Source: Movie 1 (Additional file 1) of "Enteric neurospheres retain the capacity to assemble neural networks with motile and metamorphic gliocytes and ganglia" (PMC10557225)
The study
The authors dissociate the intestine of day-14 fetal mice into mixed single cells (which they call "enterocytes", meaning all cells from the gut tissue) and culture them in two media, neurosphere medium (NSM, serum-free with EGF and bFGF) or self-renewal medium (SRM). They compare how each medium affects enteric neural stem cells, which can be grown as spherical aggregates called neurospheres, and what these cells go on to form.

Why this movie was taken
It documents the NSM culture after repeated passaging. Dispersed gut cells were grown non-adherently in NSM and passaged 3 times, every 4–5 days. It is a single live microscope view with no fluorescent marker described; objects look bright on a black background. Scale bar 250 µm; its position and length differ between the first and last frames, so the view may be shifted or enlarged. No clock is printed, and the frame interval and optics for this movie are not stated.

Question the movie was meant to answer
What does the culture contain after repeated passages in NSM, in what form and amount, and how do its contents behave in the well?

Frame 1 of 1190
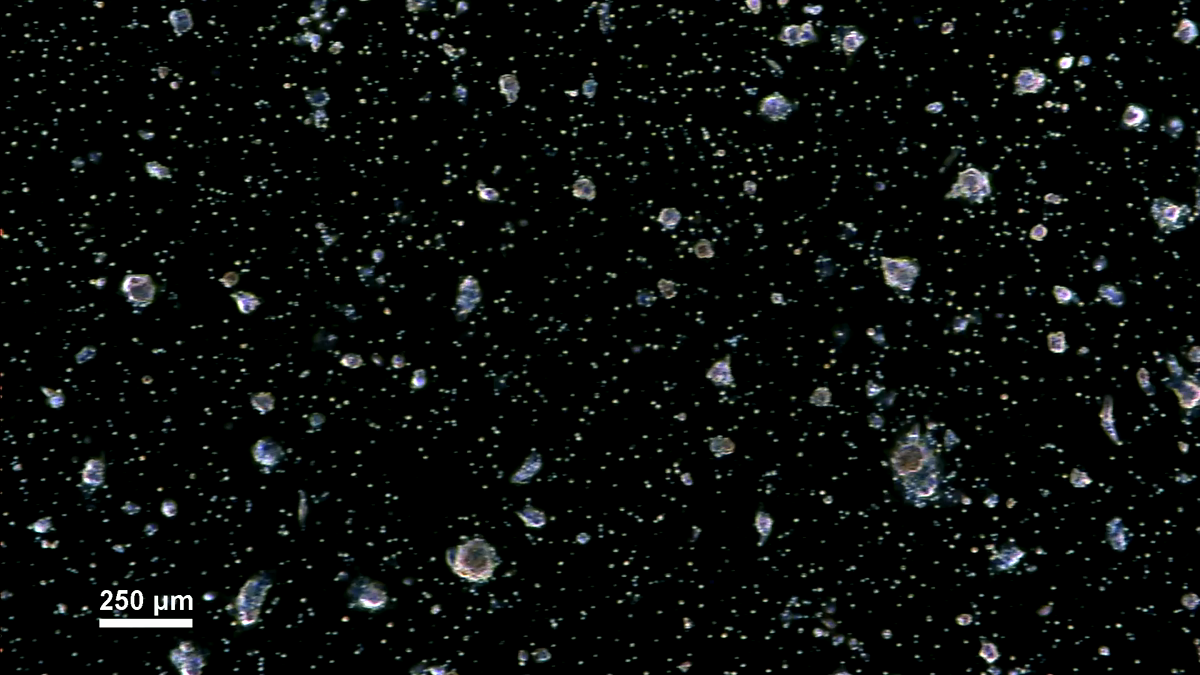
This culture began as the whole fetal mouse gut wall reduced to single cells: enteric neural crest progenitors, neurons and glia mixed with smooth muscle, mesenchyme and epithelium. In other work, EGF and bFGF in serum-free medium favour proliferation of neural progenitors, and without a surface to grip, these cells divide while staying joined by cadherin-type adhesion, rounding into free-floating neurospheres. Each passage breaks the spheres up and tests which cells can rebuild them; cells that depend on anchorage or serum tend to drop out. The experiment asks what survives three rounds of this, and how it behaves.

At this point the population is mostly dispersed. Very many particles roughly 8 µm across, at the small end for whole rounded cells, lie among aggregates mostly about 30–80 µm, with a few exceeding 100 µm. Aggregates wider than 50 µm number about ten per square millimetre, so they are a minority of bodies but not scarce. A few are compact and round, as expected of neurospheres, but many are ragged, angular or elongated, suggesting loose clumping, incomplete dissociation or dying cells as much as clonal growth. Contrast comes only from light scattering, so neural identity and viability cannot be read here: in other work, non-crest gut cells form spheres of similar size and shape (PMC4370605), and some small particles may be dead cells or debris. One frame also cannot show whether anything is attached, drifting or moving actively.

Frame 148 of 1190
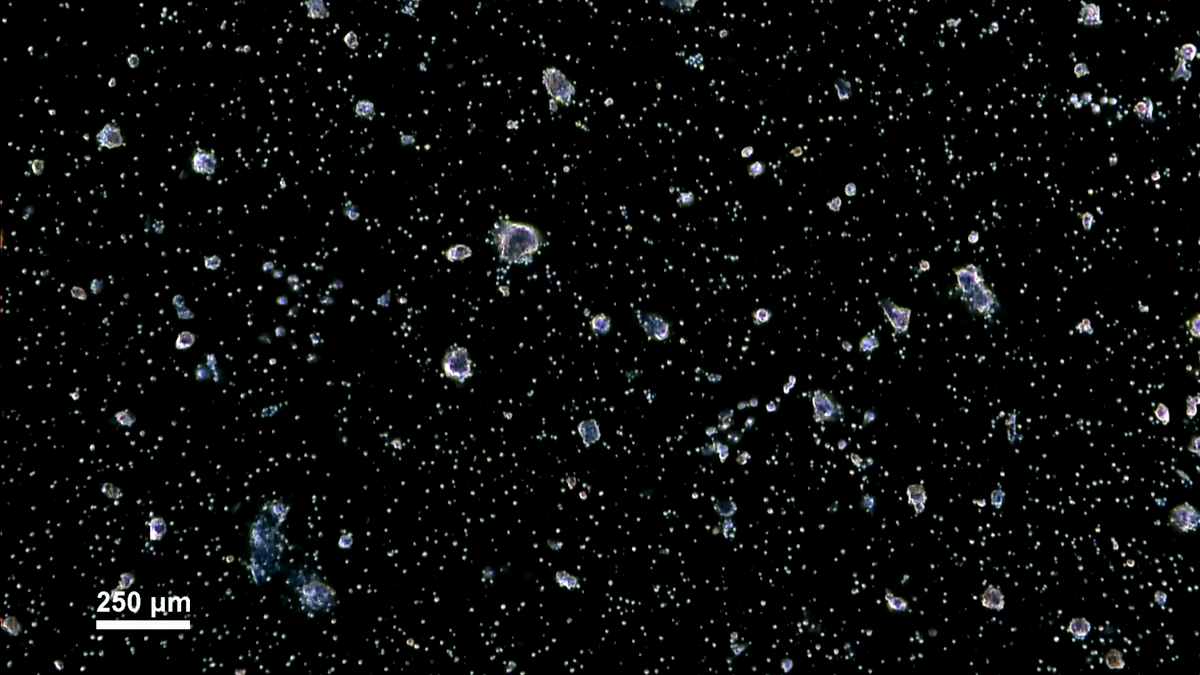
The culture is essentially at rest: cells and aggregates keep their shapes and spacing while the whole population shifts together as the view is moved across the well. A large, loose clump and its smaller companion, for example, hold the same arrangement from their first appearance. Single cells streak more when the view moves faster, as in continuous recording, so the interval probably lasts only seconds. Aggregates and single cells probably lie settled on the well floor, since freely suspended bodies of such different sizes should drift and sink at different speeds. Settling is not adhesion, though, and I see no outgrowing processes that would indicate firm attachment; thin, spread cells might scatter too little light to show.

The newly surveyed area shows a similar composition: abundant single-cell-sized particles and mostly small aggregates, about eight per square millimetre being wider than 50 µm, so large spheres are a minority in both places. A two-lobed aggregate about 170 µm long could be two spheres that stuck together earlier, while groups of small, separate clusters could be fragments of a disrupted aggregate or early regrowth. No fusion, division or growth is visible here.

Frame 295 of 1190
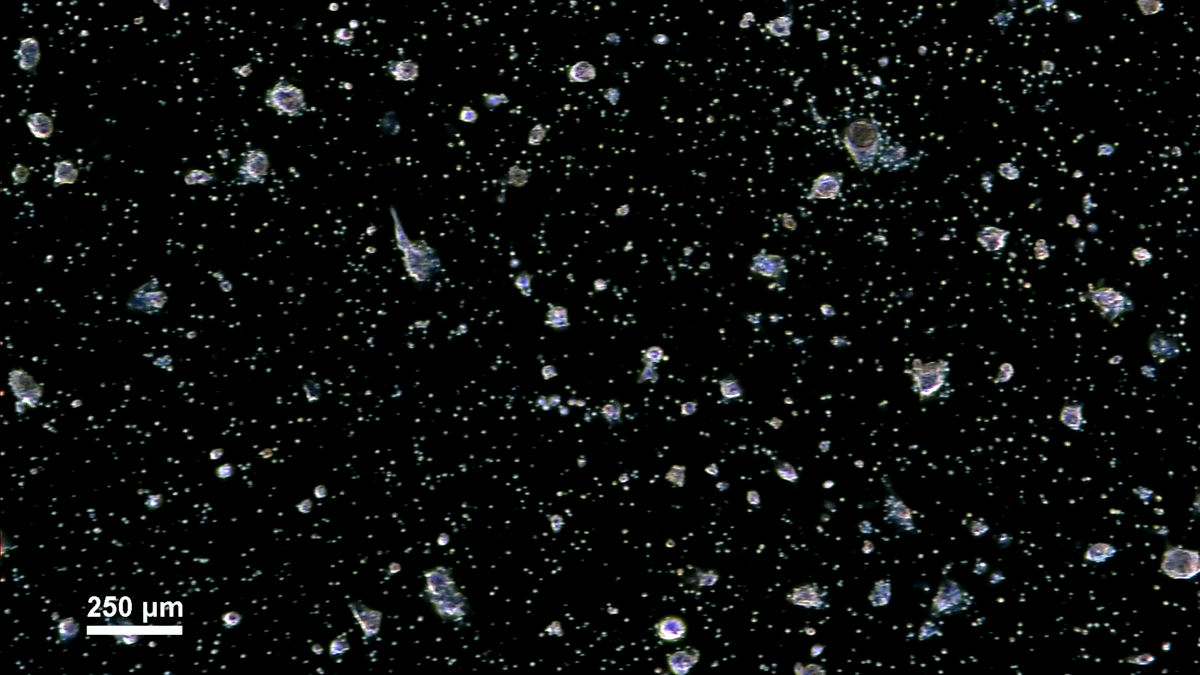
The culture is still at rest. Aggregates keep their shapes, spacing and orientation while the view moves to a neighbouring area, and the two-lobed aggregate neither separates nor rounds up. Cohesive, surface-tense tissue tends to round up over hours, so the lack of rounding may only mean that this sequence is short.

One aggregate carries a tapering tail about 100 µm long, which neither extends, retracts nor swings. It looks too broad at its base for a single neurite; a drawn-out strand of cells or matrix, perhaps left by dissociation or by contact with the well floor, seems more likely. A fainter tail on another aggregate shows that such shapes recur, but neither establishes neuronal differentiation or attachment.

A roughly 100 µm rounded aggregate sits among a halo of single-cell-sized particles. It could be shedding cells, breaking down or simply lying among settled debris, since no particle is seen leaving or joining it. Compact spheres remain a minority.

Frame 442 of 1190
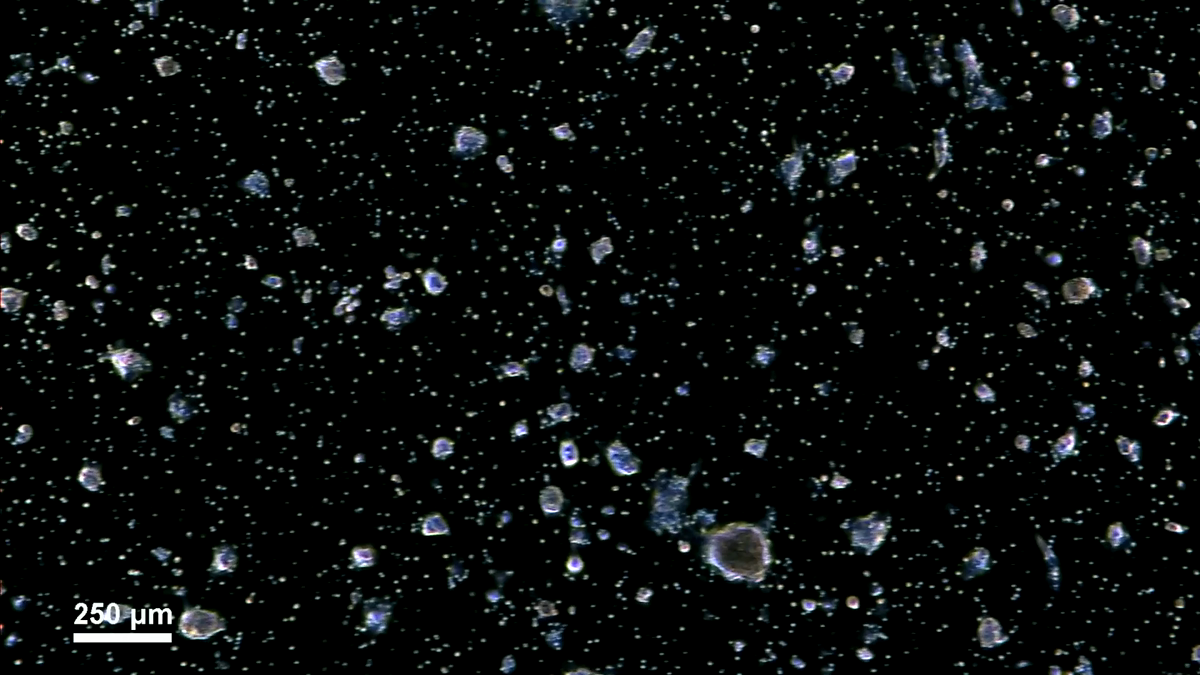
The culture remains at rest as the view reaches new ground: the haloed aggregate keeps its neighbouring particles in the same arrangement until it leaves the field, so active shedding is not supported over this interval.

The new area holds the largest compact body so far, about 160 µm across, with a smooth bright rim and dense interior. Strong cell-cell adhesion probably gives it this rounded outline, as in a neurosphere, but sustained division and merging of smaller clusters could both build it. Its darker centre probably reflects thickness and edge scattering; it is not evidence of a necrotic core.

Beside it lies a similarly long but loose, granular mass, perhaps dying cells or debris held by matrix or released DNA. More than 1 mm away, several ragged, elongated clusters share a rough orientation, possibly pieces of a torn strand or material aligned by flow. Compact, sphere-like bodies thus persist, but large ones remain a small minority among many smaller aggregates.

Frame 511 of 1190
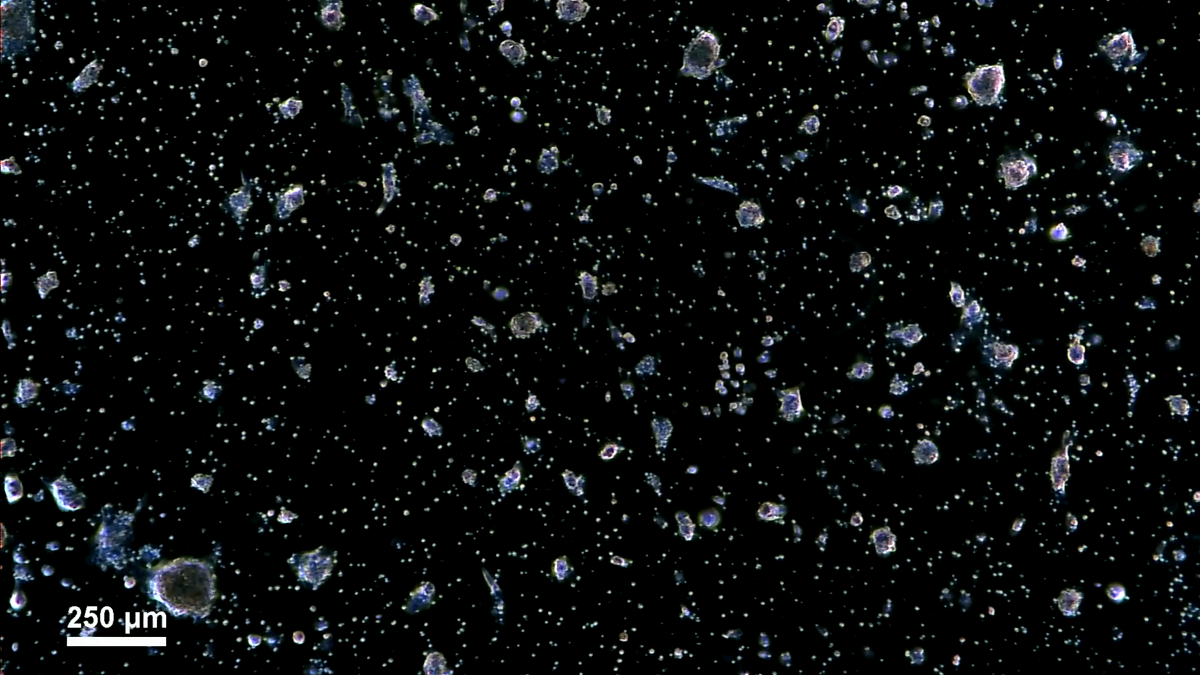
The culture stays at rest while the view moves on. The large compact aggregate and the loose granular mass beside it keep their shapes and their gap, so the mass is neither being absorbed into the sphere nor visibly dispersing. The roughly aligned ragged clusters also hold their orientation, but another elongated body nearby lies at a steep angle to them, which weakens the idea of a flow aligning the whole well.

The new ground holds several aggregates about 80–120 µm across, so mid-sized growth may be locally richer here. Most have bumpy or angular margins, suggesting that their surface cells are less tightly joined than in a smooth neurosphere. One group consists of many separate rounded bodies, each about 20–30 µm. They could be large single cells or few-cell clusters, from a broken aggregate or from local proliferation, but none merges or divides here. Single-cell-sized particles still far outnumber aggregates.

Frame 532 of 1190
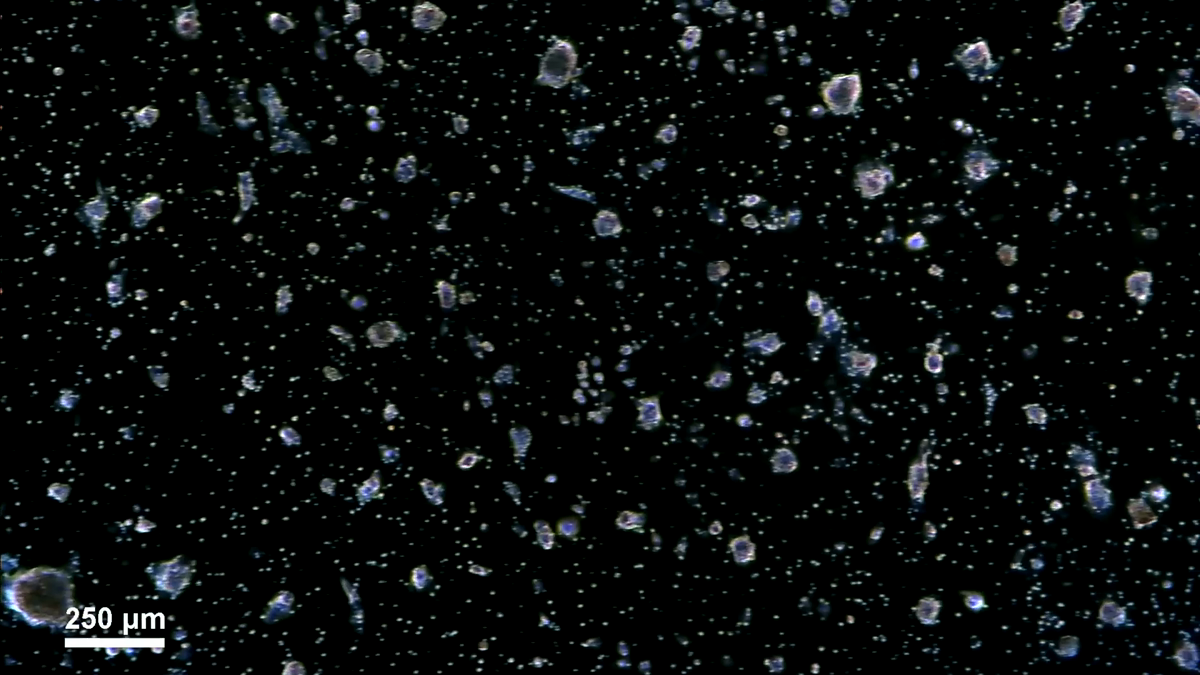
The culture stays at rest through a quick move of the view. The large compact aggregate, the aggregates of about 80–120 µm and the cluster of separate rounded bodies all shift by the same distance and keep their spacing and orientation. The smallest particles move with the large bodies, none lagging or rolling, which supports a settled population. Medium is carried along with its well, though, so this still cannot tell resting from weak adhesion. Slight streaking of single cells comes from the fast movement and is not cell elongation.

The rounded bodies in the cluster neither join nor split, so their origin stays open. The newly exposed strip adds one aggregate near 90 µm, a few smaller ones, and a short chain of two bodies touching end to end beside a duller, rounded aggregate. The chain could be two clusters sticking after chance contact, or one incompletely separated at passage. Mid-sized aggregates thus continue, without another large compact sphere.

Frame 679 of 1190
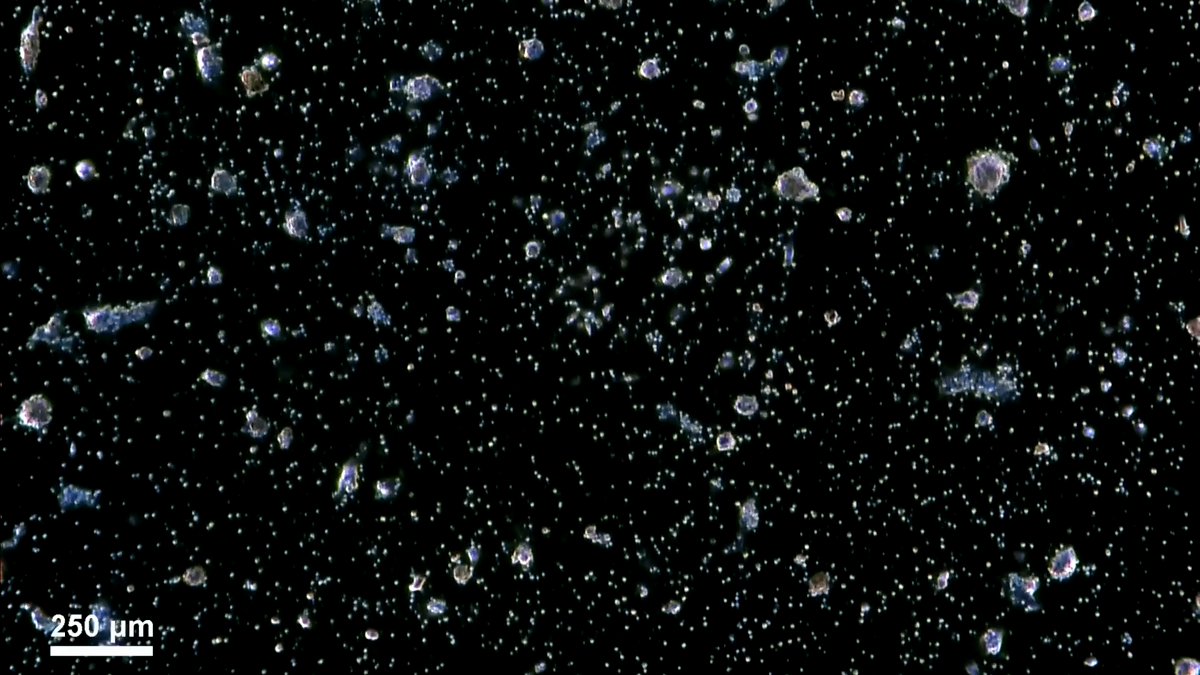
The culture remains at rest as the view crosses new ground. The end-to-end chain and the duller aggregate beside it keep their arrangement, so the chain neither fuses nor separates over this interval.

The new ground is richer in loosely held material. A body about 300 µm long has a bright-edged, denser half continuous with a granular half, and keeps this shape until it leaves view. It could be an aggregate losing cohesion at one end, or one stuck to debris through matrix or released DNA; I see no granules leaving it. Another loose mass, nearly 200 µm long, lacks any smooth boundary. Length here therefore does not mean sphere growth.

Many small bodies also lie separately in a diffuse patch, some in a rough rosette about 150 µm across, perhaps the remains of a disrupted aggregate. About 1 mm away, a rounded aggregate of about 110 µm still has a cohesive outline, so sphere-like and loosely organised material coexist, amid abundant single-cell-sized particles.

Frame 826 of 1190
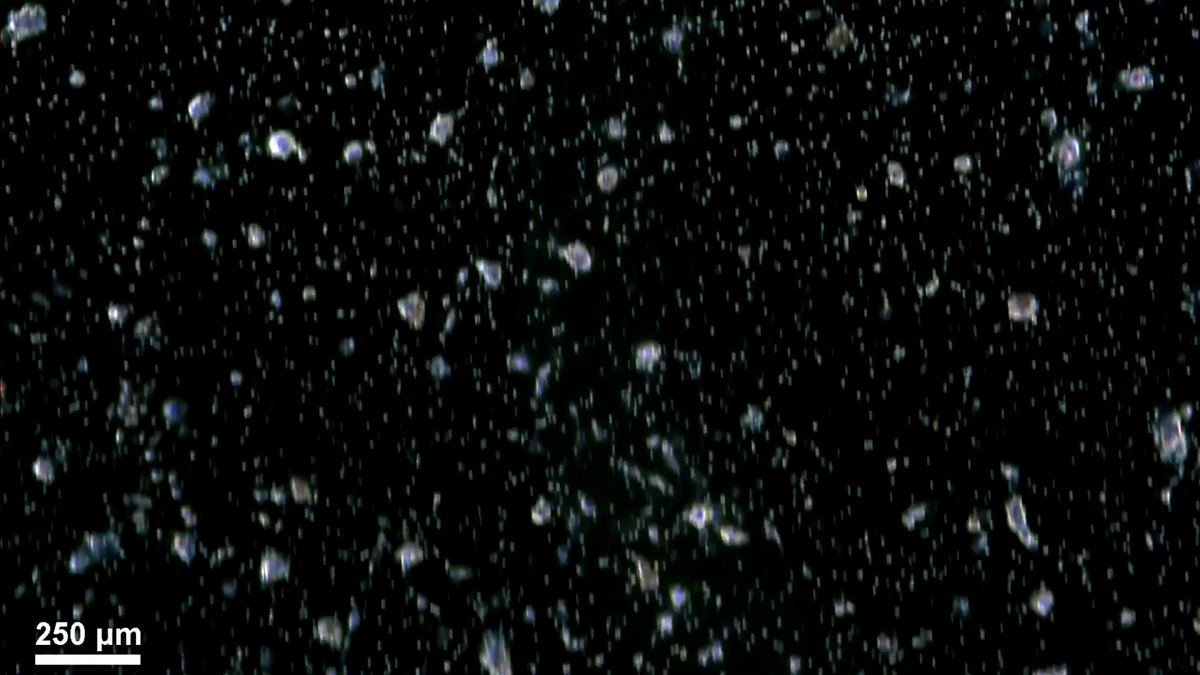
The culture remains at rest while the view crosses a long stretch of well. Aggregates and single-cell-sized particles shift together, and a bright rounded aggregate of about 70 µm keeps the small body at its margin, so neither budding nor fusion is seen.

The 300 µm body and the loose masses are left behind, and aggregates here are mostly about 40–80 µm, with no large compact sphere. Such small clusters fit limited regrowth since the last passage, or incomplete dissociation; without a view of their history, I cannot tell which.

A short tail on one aggregate is continued toward a neighbour by a curved row of separate particles, about 150 µm long; movement of the view smears the row into what looks like one strand, so a single long process is unlikely. A much finer, nearly straight thread about 400 µm long runs from a small elongated cluster past a rounded aggregate and keeps its place. It could be a long neurite or a matrix thread or fibre. Nearby, a hazy patch holds several slender, obliquely oriented bodies, about 50–70 µm long. Movement stretches the particles in another direction, so the bodies are probably truly elongated, perhaps weakly attached mesenchymal cells or stranded debris.

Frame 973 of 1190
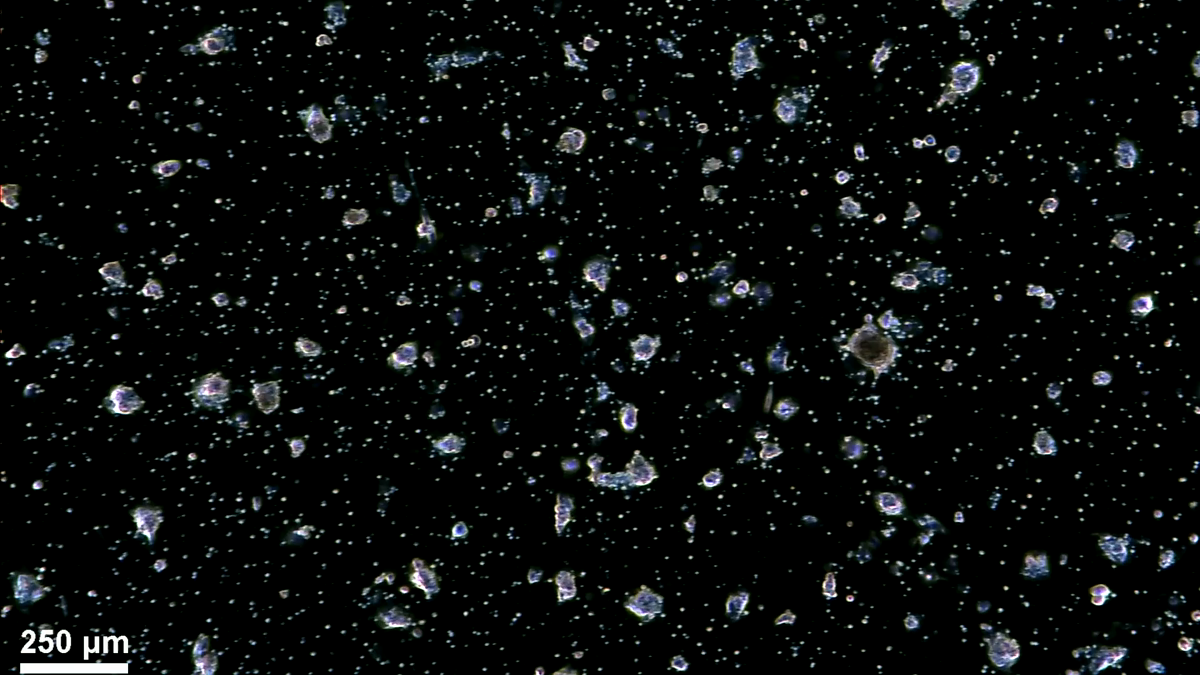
The culture remains a settled-looking population with no visible growth or fusion, and as the view slows, the single-cell-sized particles resolve as compact, rounded bodies. They show no spread outlines or processes, as expected without firm attachment, though dead cells also round up. A few blurred bodies probably lie at another depth, so not everything need rest on the floor, yet none clearly drifts past its neighbours.

The new ground adds a dense aggregate about 110 µm across, much more opaque than those around it. The printed bar has lengthened by about 16% since the start without the cells enlarging, so sizes here may be understated, and this aggregate may be as wide as the largest sphere seen at the start. Tight packing, thickness or dying cells inside could block the light. Small clusters and short projections at its margin hold their places, so they could be adhering cells, failed detachments or debris; neither recruitment nor budding is seen.

Nearby, a loose granular bridge joins two brighter bodies over about 150 µm, probably incomplete dissociation or matrix-held clumping. Another aggregate keeps its tail without extending it. Most aggregates still measure about 40–80 µm, so large compact ones remain a minority.

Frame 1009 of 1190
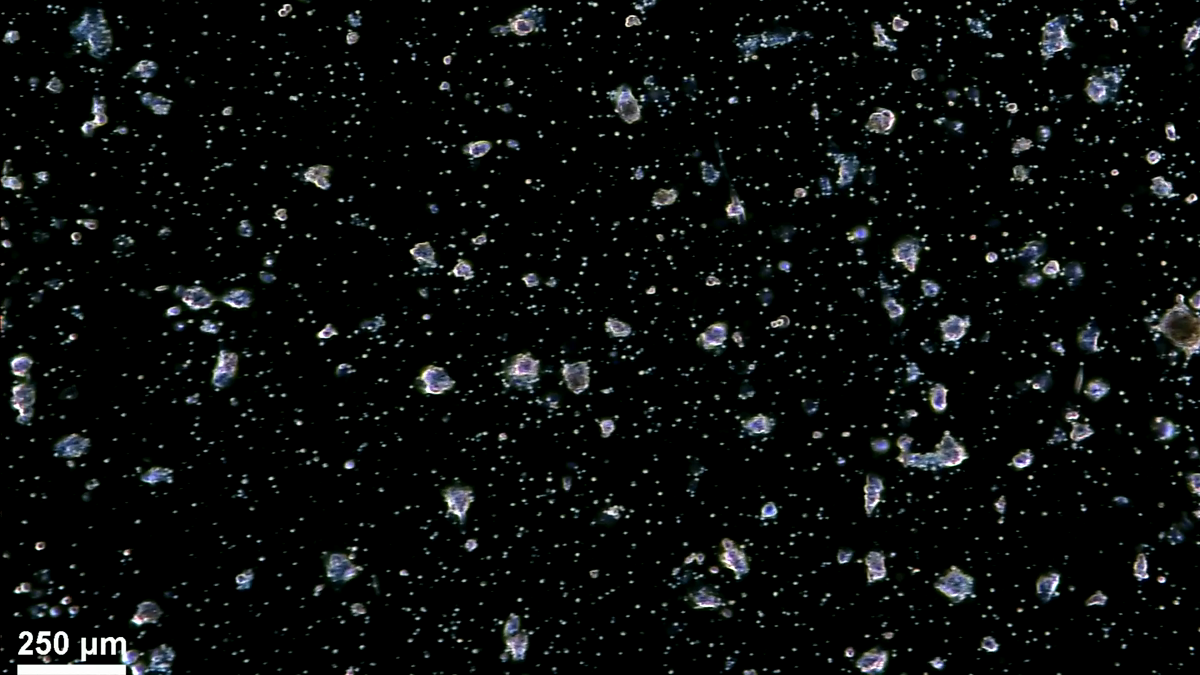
The culture shows no growth, fusion or shedding here. The dense 110 µm aggregate keeps its marginal clusters as it reaches the edge of the view, and the granular bridge neither tightens nor breaks. The blurred bodies, probably at another depth, keep pace with their sharply focused neighbours. They are therefore not drifting measurably, and could be resting on other material or held in matrix.

A doublet of two bright-rimmed, rounded bodies, about 35 µm long, stays joined. It could be sister cells still adhering after division, as in an early neurosphere, or two cells that met by chance; it neither separates nor gains members.

The newly exposed ground has two aggregates of about 70 µm lying side by side, with a narrow gap that a fine strand seems to cross and small clusters around them, plus a loose, granular mass about 100 µm across. Proximity gives such clusters a chance to merge, but these do not. No large compact sphere appears, but the new ground covers only about a square millimetre, too little to judge how often such spheres form.

